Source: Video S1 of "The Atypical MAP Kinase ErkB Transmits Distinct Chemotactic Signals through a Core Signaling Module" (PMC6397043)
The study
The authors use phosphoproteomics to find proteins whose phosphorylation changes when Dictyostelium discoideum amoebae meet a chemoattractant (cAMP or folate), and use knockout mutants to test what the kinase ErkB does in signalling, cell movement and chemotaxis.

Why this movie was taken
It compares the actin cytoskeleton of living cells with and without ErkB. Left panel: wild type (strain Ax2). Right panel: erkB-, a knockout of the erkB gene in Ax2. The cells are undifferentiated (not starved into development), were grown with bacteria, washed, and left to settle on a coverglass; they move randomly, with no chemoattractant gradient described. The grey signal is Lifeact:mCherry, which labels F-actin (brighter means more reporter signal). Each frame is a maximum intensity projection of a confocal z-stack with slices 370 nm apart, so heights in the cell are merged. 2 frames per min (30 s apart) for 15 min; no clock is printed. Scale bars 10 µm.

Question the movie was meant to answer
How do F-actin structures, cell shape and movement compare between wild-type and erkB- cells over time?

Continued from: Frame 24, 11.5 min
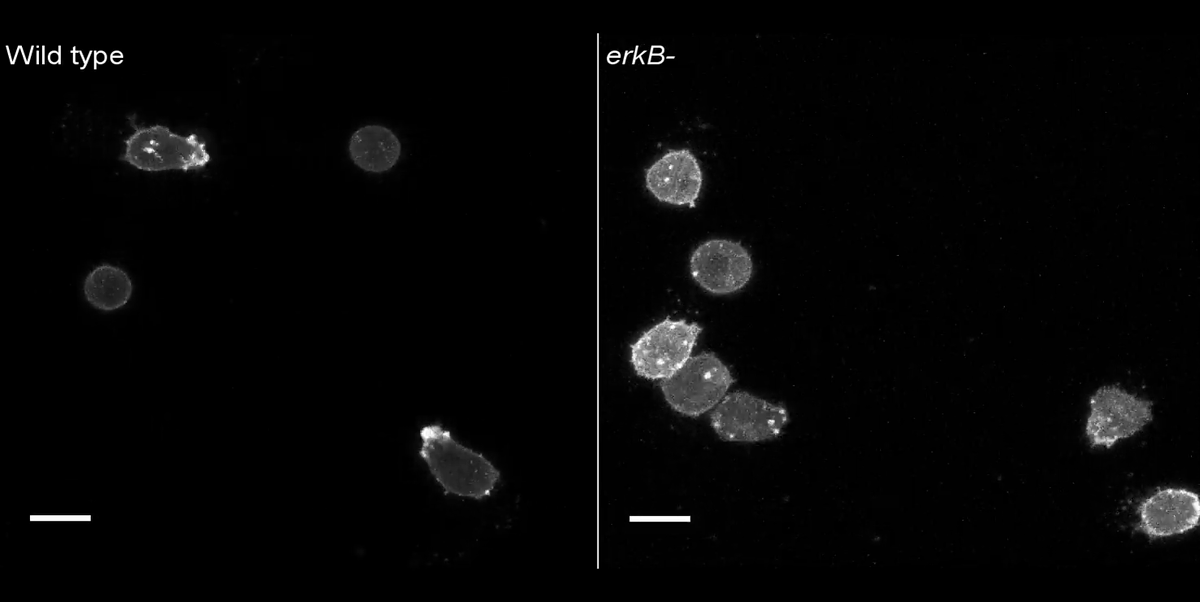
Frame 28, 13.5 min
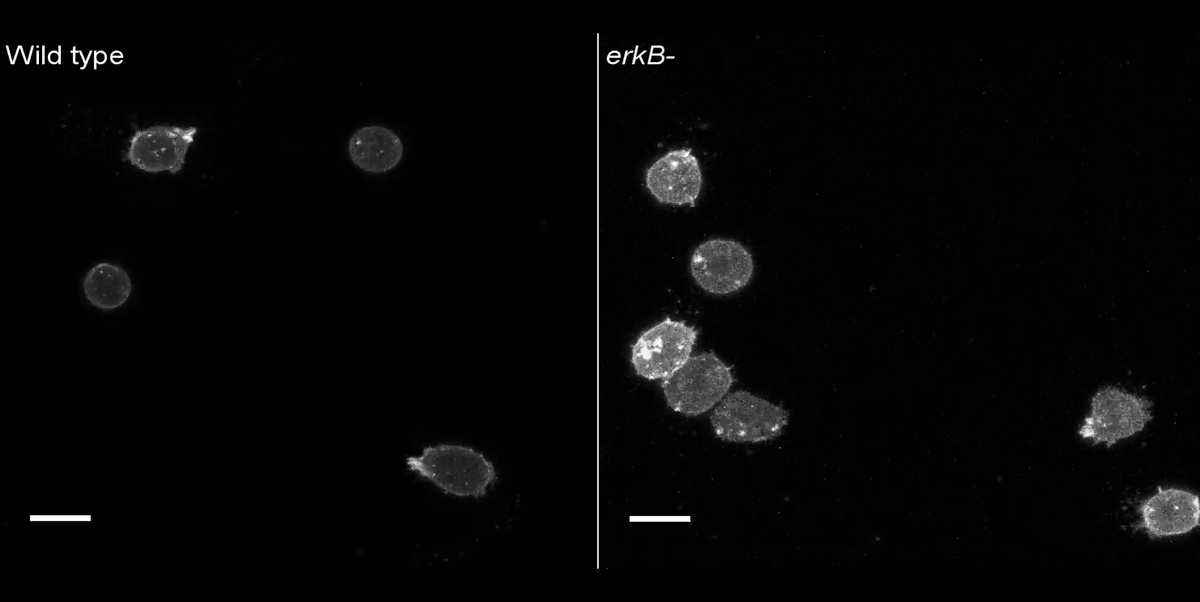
Wild-type cells are still reshaping their fronts, but this activity steers and deforms them more than it moves them. The broad cell extends its actin-rich tip about 2 µm, narrows it to a thin spike, then draws it back about 4 µm, leaving a concave end with F-actin strongest at one corner. Its body spots largely vanish by 12.5 min, while the spike is out, and new ones appear behind the concave end, so they turn over within a minute or so. Short-lived actin on new macropinosomes fits, but ventral patches do too. The wedge-shaped cell flattens its knob and re-forms it, opens it into a dimmer lobe rimmed with F-actin, possibly a cup, and then narrows it to a ragged, actin-rich tip, while its front swings sideways and its body realigns around a nearly fixed rear. Both compact cells remain round.

Among erkB- cells, the brightest clustered one assembles a dense patch that breaks into bright spots, and the one above the lowest rebuilds its corner protrusion. None of the mutants moves, so their actin remains active without translocation.

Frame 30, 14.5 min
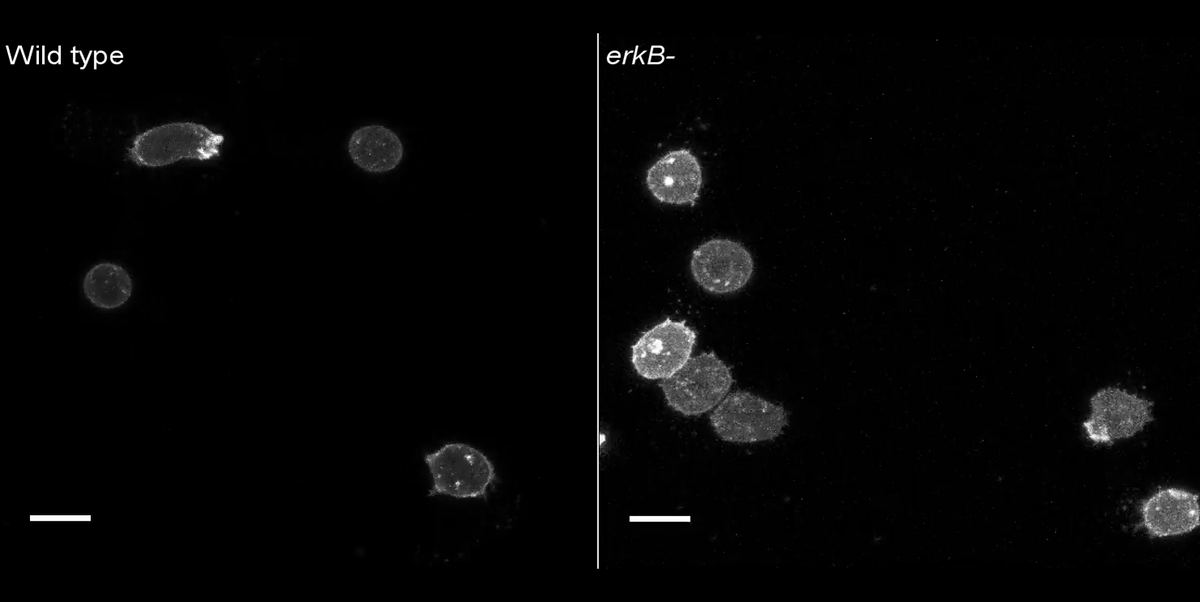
Wild-type cells are now showing both outcomes of front competition. The broad cell spreads F-actin from its corner across the formerly concave end and advances that tip about 3.5 µm in 30 s, then only about 1 µm more as the F-actin condenses into clumps. Its rear stays put, so the cell stretches before the back follows. The wedge-shaped cell shrinks its ragged tip to a small knob, then loses it and pulls that end in by about 3 µm, becoming rounder with short spikes at two corners.

Body spots fade as the broad cell rebuilds its front and appear as the wedge-shaped cell loses its own. This could mean fresh macropinosomes, or actin regulators shifting to ventral patches.

Among erkB- cells, the uppermost gathers F-actin into one bright spot, and the brightest clustered cell scatters, then regroups its patch. The one above the lowest shrinks and broadens its corner front. These bodies stay in place, although a bright patch newly at the field edge may belong to a mutant entering.

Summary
Vegetative Dictyostelium cells build local F-actin fronts, known from other work to depend on Ras, Rac and Arp2/3, and move when the rear follows. Without a described gradient, fronts here arose, competed and collapsed within 30 s to a few minutes. The wedge-shaped wild-type cell resolved two fronts into one by 1.5 min, split it by 2.5 min, and lost its front by 14.5 min. The broad cell reversed its apparent rear by 1.0 min, stretched behind an actin-rich tip at 5.5 min, and rebuilt that front at 14.5 min. Their centres shifted about 7 and 10 µm overall. The broad cell's rear advanced about 12 µm, mostly before 9.5 min, while its front came and went, so shortening adds to its displacement. The upper compact cell crept over 8 µm by 7.0 min, then withdrew its front, rounded and fell back about 2.5 µm; the lower barely moved.

The erkB- cells also built dense fronts. One extended about 6 µm by 0.5 min, then withdrew. The mutant above the lowest repeatedly built a corner lobe without travelling. Only the early extender and the lowest mutant shifted clearly. The former moved about 4 µm and drifted partly back; the latter's rear advanced 4–5 µm, but the field edge clips its front, so its travel is uncertain.

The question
The movie answers partly. Both genotypes polarise F-actin and turn it over, but three of four wild-type cells moved about 6–10 µm net, while five of seven mutants stayed essentially in place (compare 0.0, 5.5 and 14.5 min). Mutants were mostly rounder, with more speckles and spikes; wild-type cells more often elongated. The mutants are not uniform. Relative to each cell's own body signal, the uppermost and the two isolated lower mutants carried a sizeable bright patch in about three-quarters or more of frames up to 9.5 min, like the wild-type cells. The single round mutant and the two dimmer clustered ones almost never did, showing mainly puncta; the brightest clustered cell is too near saturation to score this way. Wild-type compact cells rounded up by about 10 min, and fronts became rarer in both panels, so the later contrast rests on two wild-type cells. In starved cells a pseudopod extends for only about 12 s (PMC7725310), so 30 s sampling cannot compare pseudopod lifetimes. A few cells, possibly unequal reporter expression, fading signal and mutant clustering limit the comparison, and the movie cannot identify ErkB's mechanism or test chemotaxis.

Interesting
1. Fronts restart where earlier ones failed, notably at one mutant's corner (1.5, 5.5 and 14.5 min). Active Ras or PIP3 may persist there, or local adhesion may favour assembly. The recurrence is clear, the cause uncertain. Co-imaging Ras/PIP3 reporters and inhibiting PI3K would test it.

2. In the broad wild-type cell, body spots peak when its front is lost (10.5 min) and fade as a front rebuilds (14.5 min); the wedge-shaped cell gains spots as its front disappears (14.5 min). Over the whole movie the opposition is only moderate in the broad cell (r about −0.4) and not consistent in the wedge-shaped one. Fronts and spots may share actin regulators, or the spots may coat new macropinosomes. Basal actin patches are also likely, being common in axenic strains during early starvation (PMC5154761). Fluid-phase dextran and TIRF imaging would separate them.

3. Wild-type compact cells round up and stall by about 10 min, and several mutants become smoother. Almost every cell also covers less area and gives less total signal by the end, partly fading and partly loss of spikes and spreading. This could be spontaneous quiescence or stress from light or washing. The rounding is clear, the cause unknown. Lower illumination, unimaged control fields and longer recovery would test it, and show whether mutants are more sensitive.

